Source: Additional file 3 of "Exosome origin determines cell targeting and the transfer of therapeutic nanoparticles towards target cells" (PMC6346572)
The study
The authors load PEG-coated hollow gold nanoparticles (PEG-HGNs, about 40 nm) into human placental mesenchymal stem cells (MSCs), which can release them inside exosomes. They study how this material moves between cells of the same or different types in culture.

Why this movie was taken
It follows nanoparticle movement live in a co-culture of MSCs and monocytes. From the text, MSCs were first incubated with PEG-HGNs (0.125 mg/mL, 24 h), then 50,000 loaded MSCs were cultured with 50,000 monocytes in one well. Imaging is label-free DIC with a 20x objective, at 37 °C; no fluorescent marker is described for this filming. Frames were taken every 15 min for 3 days. Single grey panel, with no visible clock or scale bar in the two frames checked. Unsure: the file caption says only "Time-lapse video"; the first and last frames differ in brightness and cell arrangement, so several clips or conditions may be joined, and playback timing is uncertain.

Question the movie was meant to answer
Where do the nanoparticles go over time in the co-culture, and which cells, if any, take them up?

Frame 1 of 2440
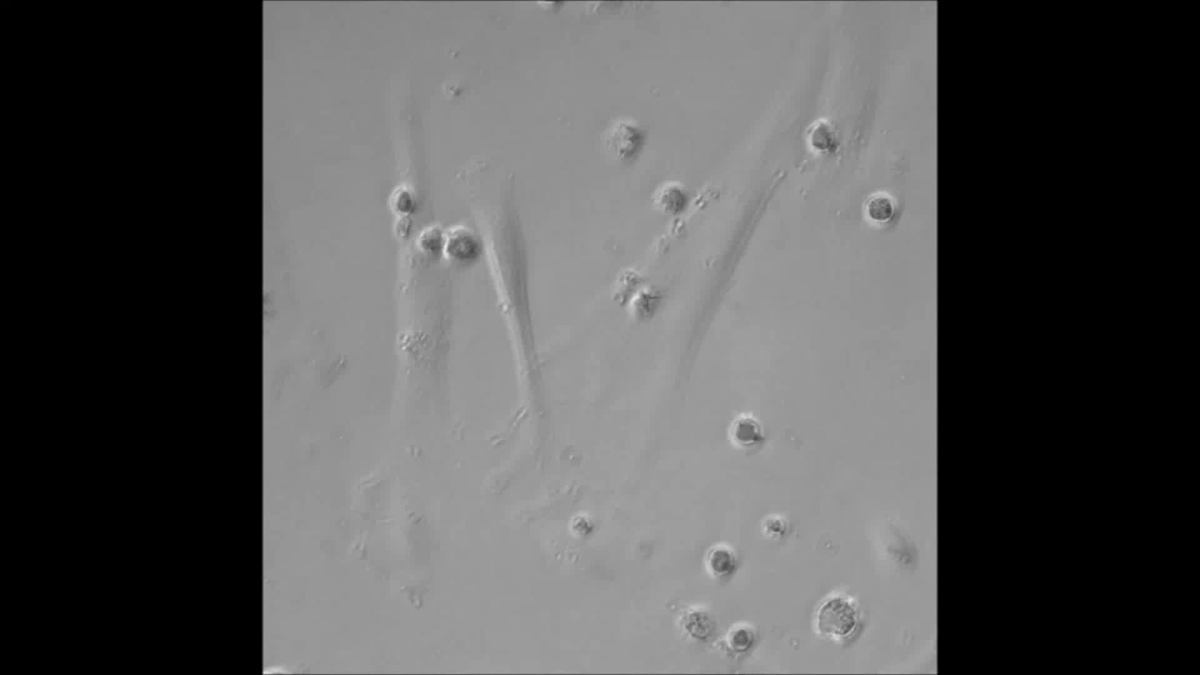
Two cell types share this well: placental MSCs preloaded with PEG-coated hollow gold nanoparticles, and monocytes that received none directly. The MSCs are adherent, migratory stromal cells, pulled into long, thin spindles by focal adhesions and actin stress fibres; several lie stretched across the substrate here, so flat that DIC barely outlines them. The rounded, refractile cells are probably monocytes, loosely attached and scattered singly or in small groups, some resting on or against MSCs. Without a marker, a few could instead be rounded or dying MSCs, especially the larger granular one.

MSCs typically take up such particles by endocytosis and hold them in endosomes. When multivesicular bodies fuse with the plasma membrane, some gold can leave inside exosomes, which a phagocytic monocyte could then engulf, along with free particles or debris from dead cells. The experiment asks whether gold makes that journey.

At the start, the MSCs are spread and look viable. Small granules cluster over and beside them, and several round cells have dark interiors. Single 40 nm particles and exosomes are too small to resolve, so the granules could be gold-filled vesicles, ordinary organelles or debris, and the dark interiors may be just cell thickness. No transfer can be inferred yet.

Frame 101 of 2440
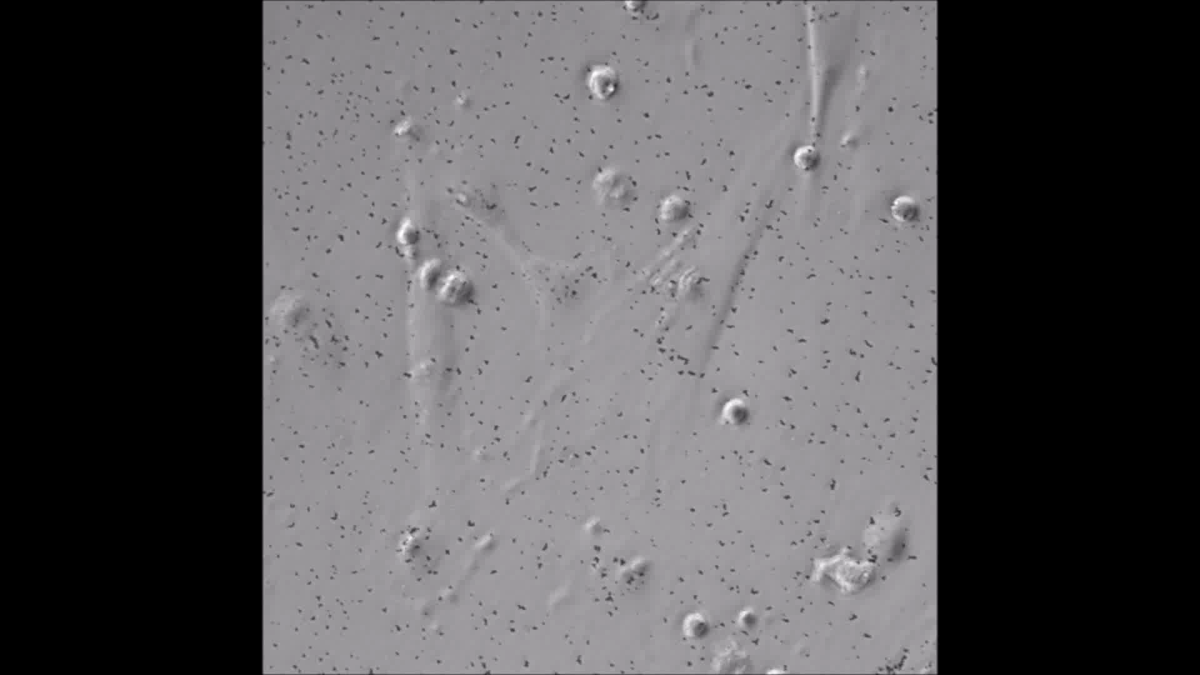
One MSC divides over this interval, so its cell cycle remains active. It retracts from a long spindle, rounds up, splits into two, and the two daughters flatten back onto the substrate. In dividing adherent cells generally, focal adhesions disassemble and cortical tension rises for rounding; respreading reverses this. Any gold-filled endosomes would be shared between daughters.

Meanwhile dark specks appear across the whole substrate, becoming more numerous and coarser. Their spread over cell-free areas fits particle aggregates settling from the medium better than local MSC secretion, so free gold may be present; precipitate or microbes remain possible. Specks concentrate over the respread daughters and beside some other MSCs, probably because migrating cells gather them, but surface attachment and uptake look alike here. Most round cells show no comparable build-up.

The large granular cell becomes irregular and shifts position, so motility or blebbing are both possible. The earlier dark interiors lightened as the imaging changed, so they were probably optical.

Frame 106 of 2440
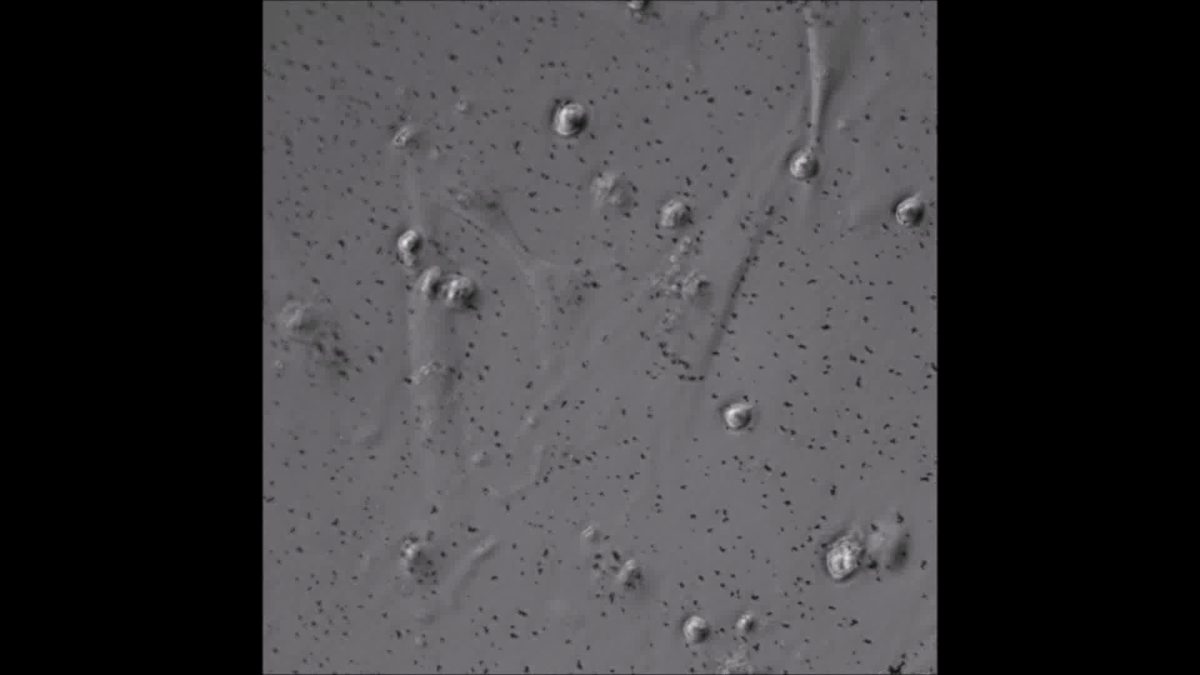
The large granular cell pulls in its irregular extension and draws up into a compact, rough-surfaced body within a few frames, while its blurred neighbour stays put. Actomyosin contraction after the front loses its grip probably drives this. A motile cell between protrusions would do it, but so would a stressed cell rounding up, so motility and dying both remain possible. Specks beside the withdrawn extension stay almost where they were, so the cell did not visibly sweep them up there. A dark clump sits between it and the neighbour, but much of it was already present, so uptake is not shown.

One round cell shifts about one and a half diameters while nearby round cells barely move, which fits a crawling or loosely attached monocyte. It carries no obvious speck load. Specks on open substrate largely keep their pattern, so they are stuck down; the darker field is an illumination change, not more gold.

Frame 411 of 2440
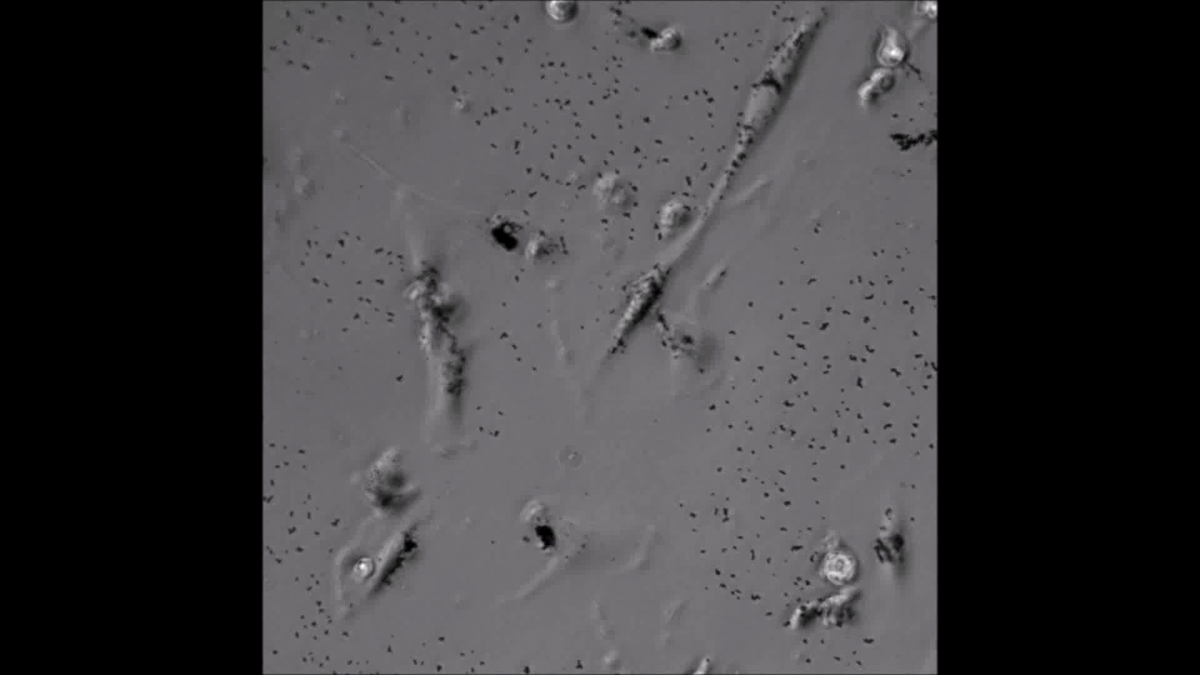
Migrating cells are now stripping the substrate of dark aggregates and carrying them along. This corrects my earlier note: the specks are stuck only until a cell pulls them off. Cleared ground grows step by step where cells have travelled, as it does when motile cells cross bead-coated surfaces (PMC2195451). Specks left there hold their positions, which argues against dissolution or washing away. Around the two round cells that never move, most specks remain, so clearing depends on crawling contact.

Loaded cells are also dividing. Three spindle cells, probably MSCs, round into refractile spheres, cleave and respread as pairs. Along the long upper-right axis, the daughters share the dark material almost evenly, about 45:55 by area. In another pair the clump lies in the cleft, is drawn into a chain, and ends with both daughters carrying compact black masses, so such a mass does not by itself mark a monocyte.

In the upper-right spindle, specks line the body and flank a clear oval, probably the nucleus. That fits endocytosed cargo hauled inward along microtubules, although actin flow sweeping surface-bound clumps rearward could look similar. The granular cell's group keeps changing shape and gains specks, favouring motility over death. The visible route is substrate to cell; exosomal transfer from MSC to monocyte remains unshown.

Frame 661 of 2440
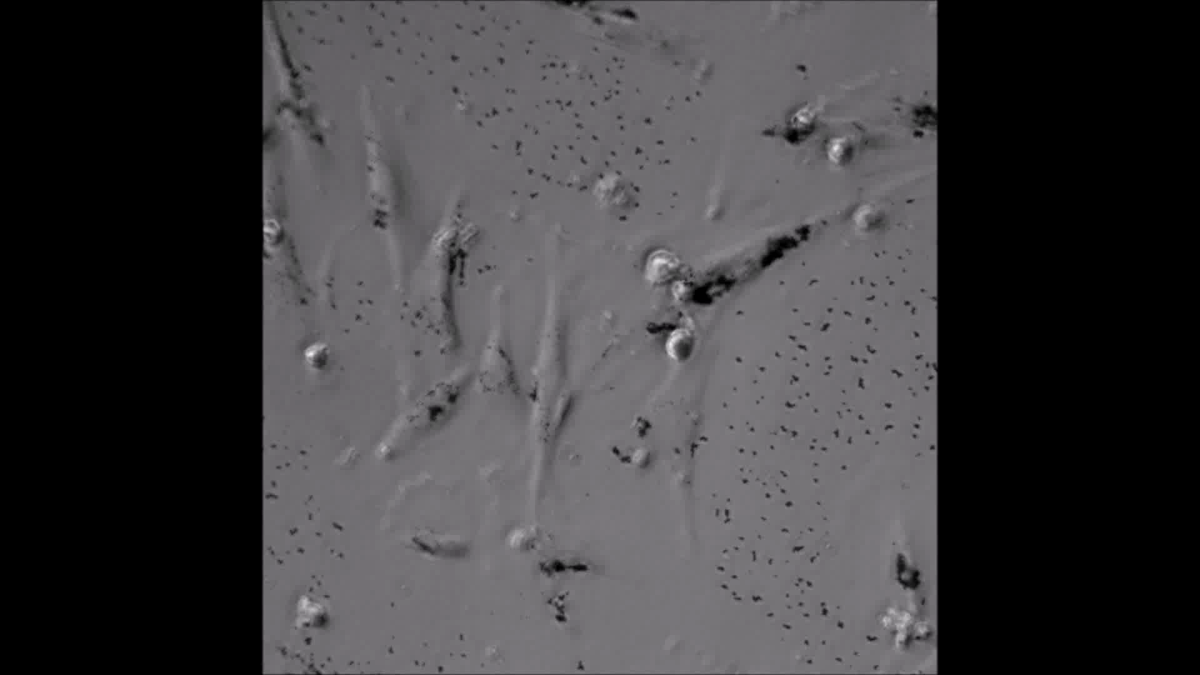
Loaded cells keep foraging, and their cargo travels and changes shape with them. The left patch of aggregates has nearly gone and the upper patch is eroded where cells passed, while the large right-hand patch, little visited, keeps its pattern. Cleared ground does not refill, so settling from the medium has probably stopped.

The compact black mass seen earlier near the stationary round cells appears to move toward the right-hand side, passing over or against refractile round cells. It ends beside or within a long spindle cell filled with dense aggregates. Its load lines up along the axis as the cell stretches, consistent with internalised endosomes or clumps bound to its surface. Round cells touch this spindle, but most remain free of dark material, so contact has not visibly produced transfer.

Near the lower edge, a loaded cell crawls in, rounds up, cleaves and respreads as two, each with its own dark clump in shares of about 43:57. Division therefore passes gold on without any exchange between unrelated cells. In the cleared centre, several thin MSCs carry only sparse specks; they may be recent arrivals or daughters sharing a load.

One correction: one of the two "stationary" round cells has left its place, so it was not permanently immobile.

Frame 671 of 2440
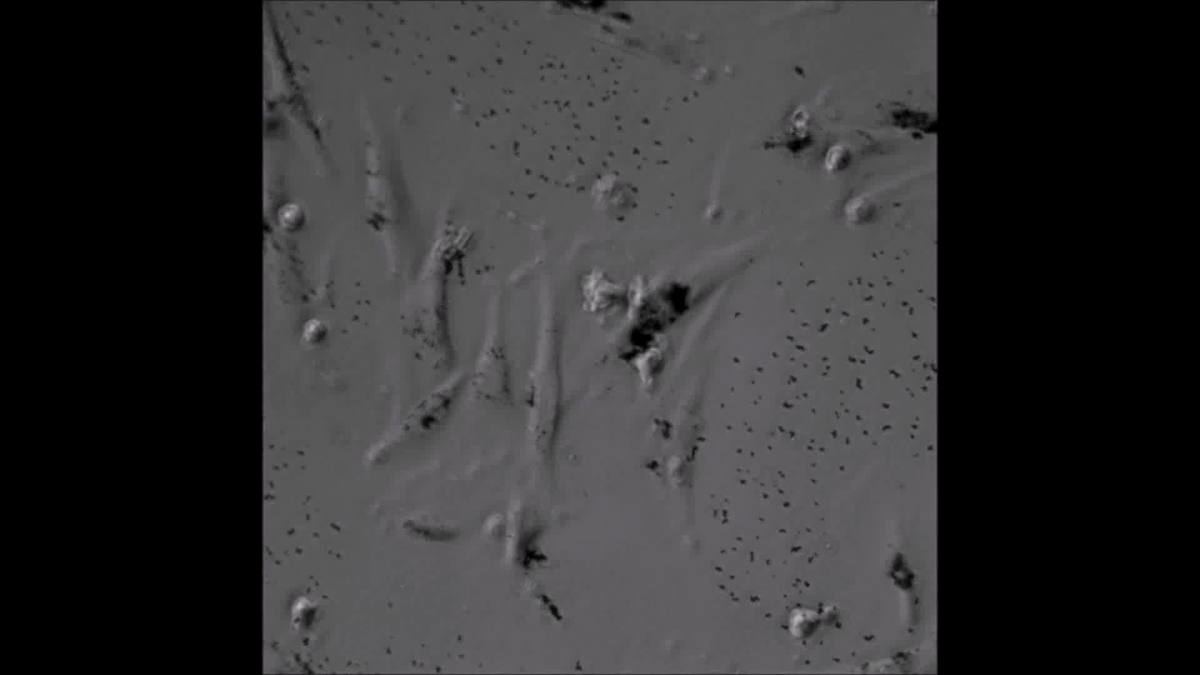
The heavily loaded spindle cell shortens and draws its cargo together. The two dark clumps that lay far apart along its axis now form one broad mass beside the round cells, while a pale, nearly empty process still points along the old axis. Actomyosin contraction after adhesions released at that end probably pulled the cell body in. Almost no aggregates remain on the vacated track, so the cargo is firmly coupled to the cell, whether in endosomes or bound to its surface.

The two large round neighbours change as well. Both lose their smooth outlines: one shifts away and becomes strongly lobed, the other lengthens against the mass. Monocyte ruffling or phagocytic probing could do this, but so could blebbing of a stressed cell. The small separate clump near the lower one now abuts or joins the main mass. Because the cells overlap, its owner is unclear, and transfer is not shown.

Specks in the unvisited right-hand patch hold their pattern, again tying movement of material to cells.

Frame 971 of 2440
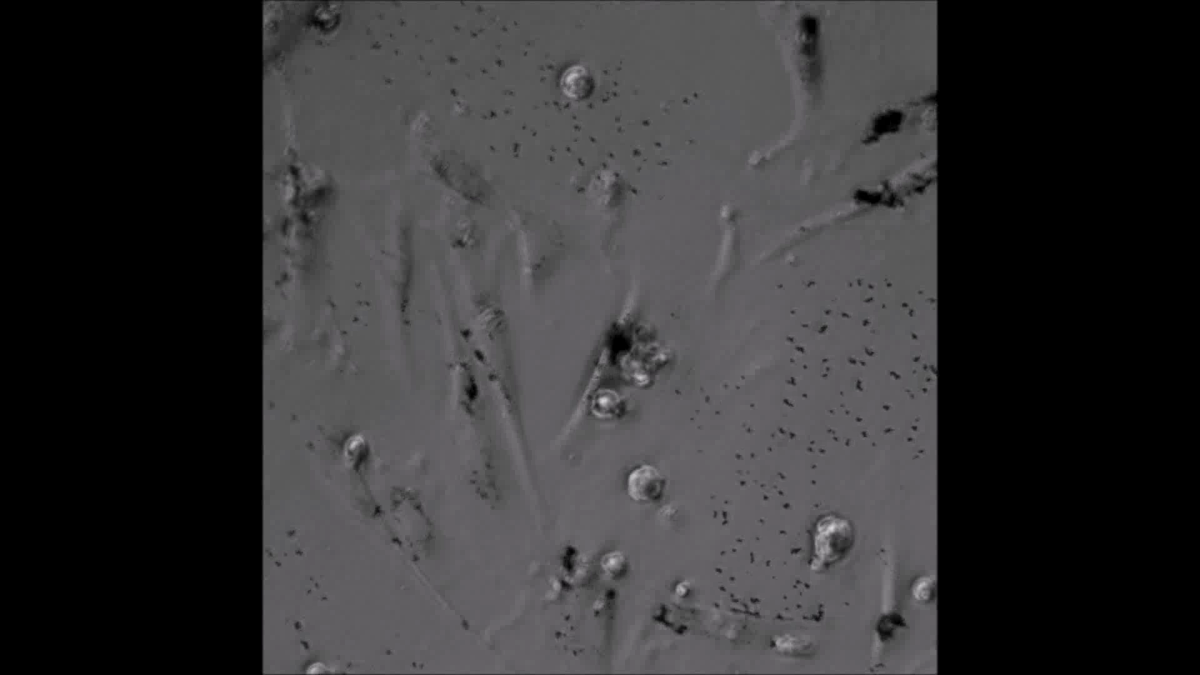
The shared dark mass now divides, and each share follows a different cell. A spindle cell, probably an MSC, stretches away from the round-cell cluster with aggregates strung along its body. A chain of them bridges to the clump behind, then breaks, and the spindle crawls off, drawing out a thin trailing process, while a compact clump stays between another thin MSC and the round cells. This qualifies my last note: the mass was either not one cell's cargo or only partly coupled to it. Two overlapping loaded cells separating, or one leaving material behind, would both fit.

Refractile, lobed cells also move dark material, so they are possible loaded monocytes. One crosses the right-hand patch in about an hour with a dark body at its rear, leaves the specks on its path in place, and joins the mass. Later another comes away from the departing spindle's rear with black material and carries it back to the retained clump. Towing on the surface and ingestion look alike.

At the upper left, a spindle MSC rounds up, cleaves and respreads, so cells continue to divide. At the lower edge of the right-hand patch, specks become aligned along a thin cell process, probably by traction or retrograde actin flow.

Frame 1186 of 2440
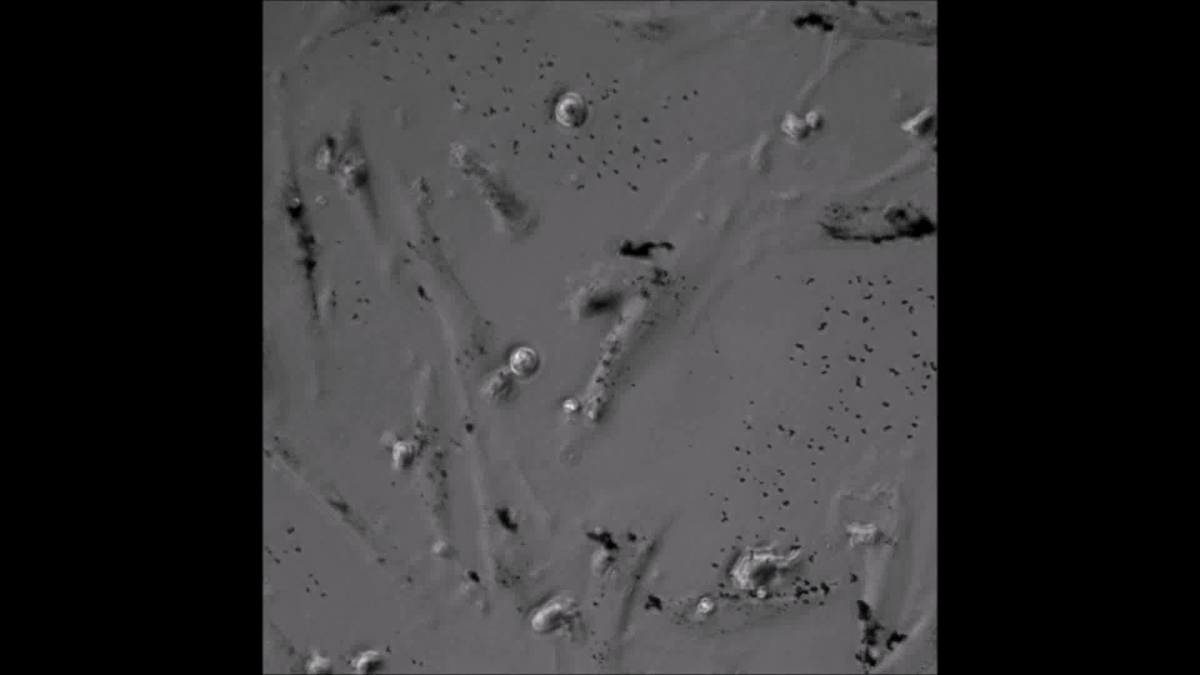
The clump kept in the central cluster is broken up and redistributed, mostly along the spindle cell rather than into the round cells. The spindle, probably an MSC, broadens and carries smaller granules along its body, while the remaining mass shifts to its upper end. A flat, speckled neighbour touching that mass then crawls away and draws it out into a long strand between the two cells. The strand parts from the departing cell and recoils toward the spindle's tip, outside its clear outline. That elastic behaviour argues that this gold was bound to surfaces, perhaps glued by adhesive matrix or membrane. The granules along the body may be endosomal or still attached outside.

The refractile bodies slide off the spindle's opposite end; one ends smooth and round, with no obvious dark load. This weakens my suggestion of engulfment there and argues against death for that cell.

On the left, dark bodies move steadily along the outstretched spindles, through cell-body translocation, endosome transport or surface flow. At the right patch's lower edge, specks gather along a flat cell's margin, with finer grains across its body, as nearby ground thins. Transfer from MSC to monocyte is still not shown.

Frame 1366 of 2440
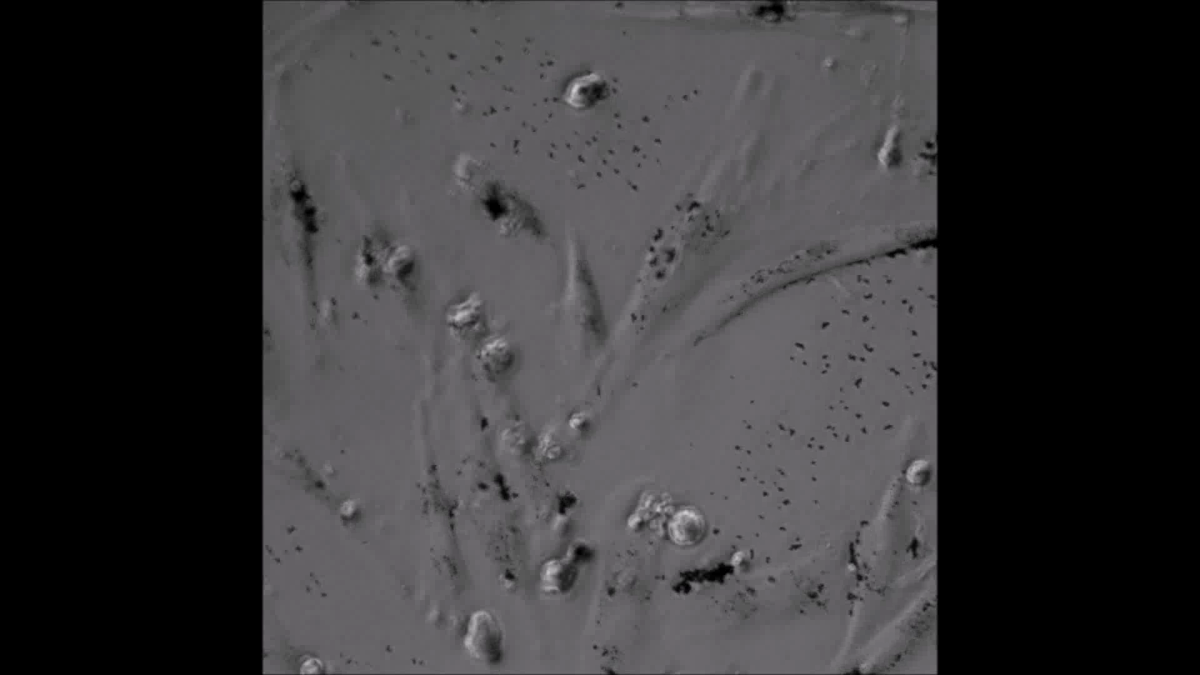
A small flat cell captures coarse gold from the central spindle. It crawls up to the strand at the spindle's tip, touches it and withdraws, and the strand shortens into a compact dark core within this cell; only a small piece stays on the tip. The cell then spreads, contracts and roams around the spindles. This is the clearest hand-off so far, and it is mechanical. The carrier could be a spread monocyte or a small MSC.

The flat cell below the right-hand patch gathers its surface load. Aggregates first extend as a beaded chain along its margin, then draw rapidly into a dense bar at one end, while finer grains remain across its body. That split suggests two pools: coarse clumps pulled together outside by actin flow or a neighbour's traction, and finer material held more tightly, perhaps in endosomes. The central spindle, probably an MSC, extends a broad, thin front, and its remaining cargo clusters in the wider cell body, consistent with inward transport along microtubules.

A refractile cell, a candidate monocyte, lifts off the beaded chain with dark material and keeps a dark lobe as it crosses the lower centre. Shading in a thick cell could mimic this. The round cell in the upper patch still clears little.

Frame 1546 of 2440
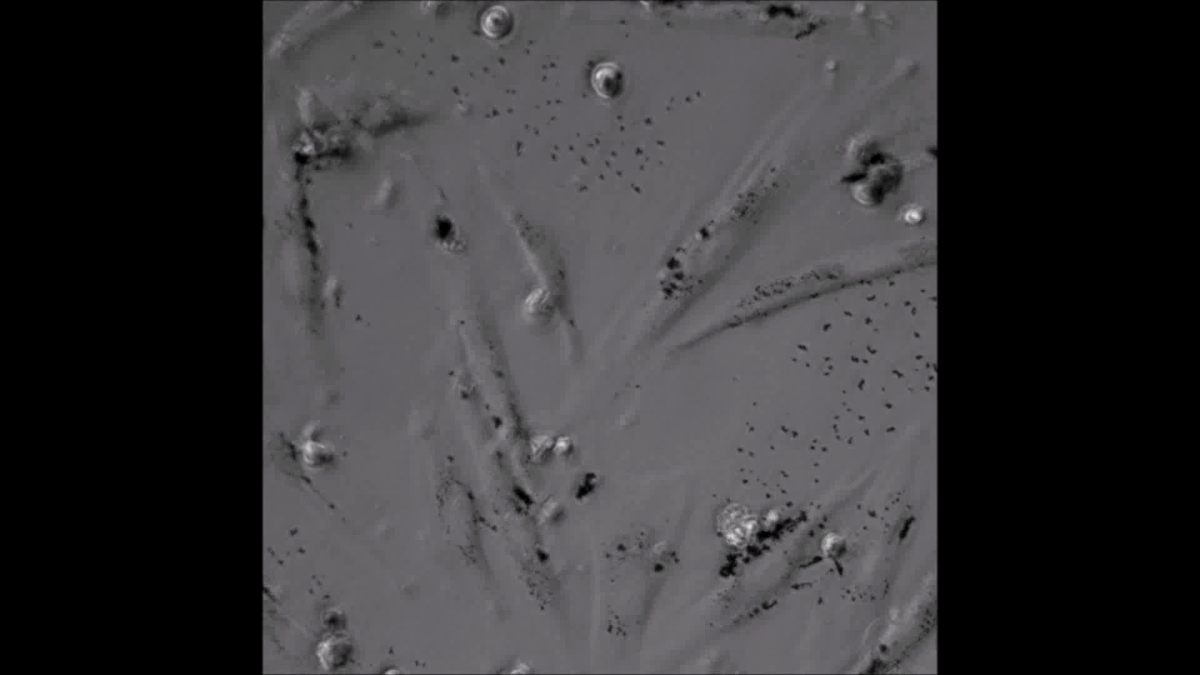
The roaming cell that captured the strand comes apart into two bodies, so its dark core was not securely held. After a round cell passes against it, the core leaves with a small granular body while a flat, speckled cell stays behind and later joins cells at the upper left. A small loaded cell detaching from a larger one, or a shed clump or fragment, would both fit.

The refractile cell with the dark lobe crawls over the lower spindles and away toward the lower-left edge, keeping its lobe throughout. This lasting association makes it the best candidate for a loaded monocyte, although the lobe could be a small attached cell or shading.

In the central spindle, probably an MSC, coarse granules gather at one end of the clear, probably nuclear, oval and finer ones at the other. That favours endosomes packed around the nucleus, though flow of surface clumps is not excluded.

Round, lobed cells move onto the dense bar below the right patch and remain there without visibly darkening, so prolonged contact has not shown uptake. At the upper right, a loaded spindle enters, then contracts into a dark, two-lobed body; retraction or early division are both possible.

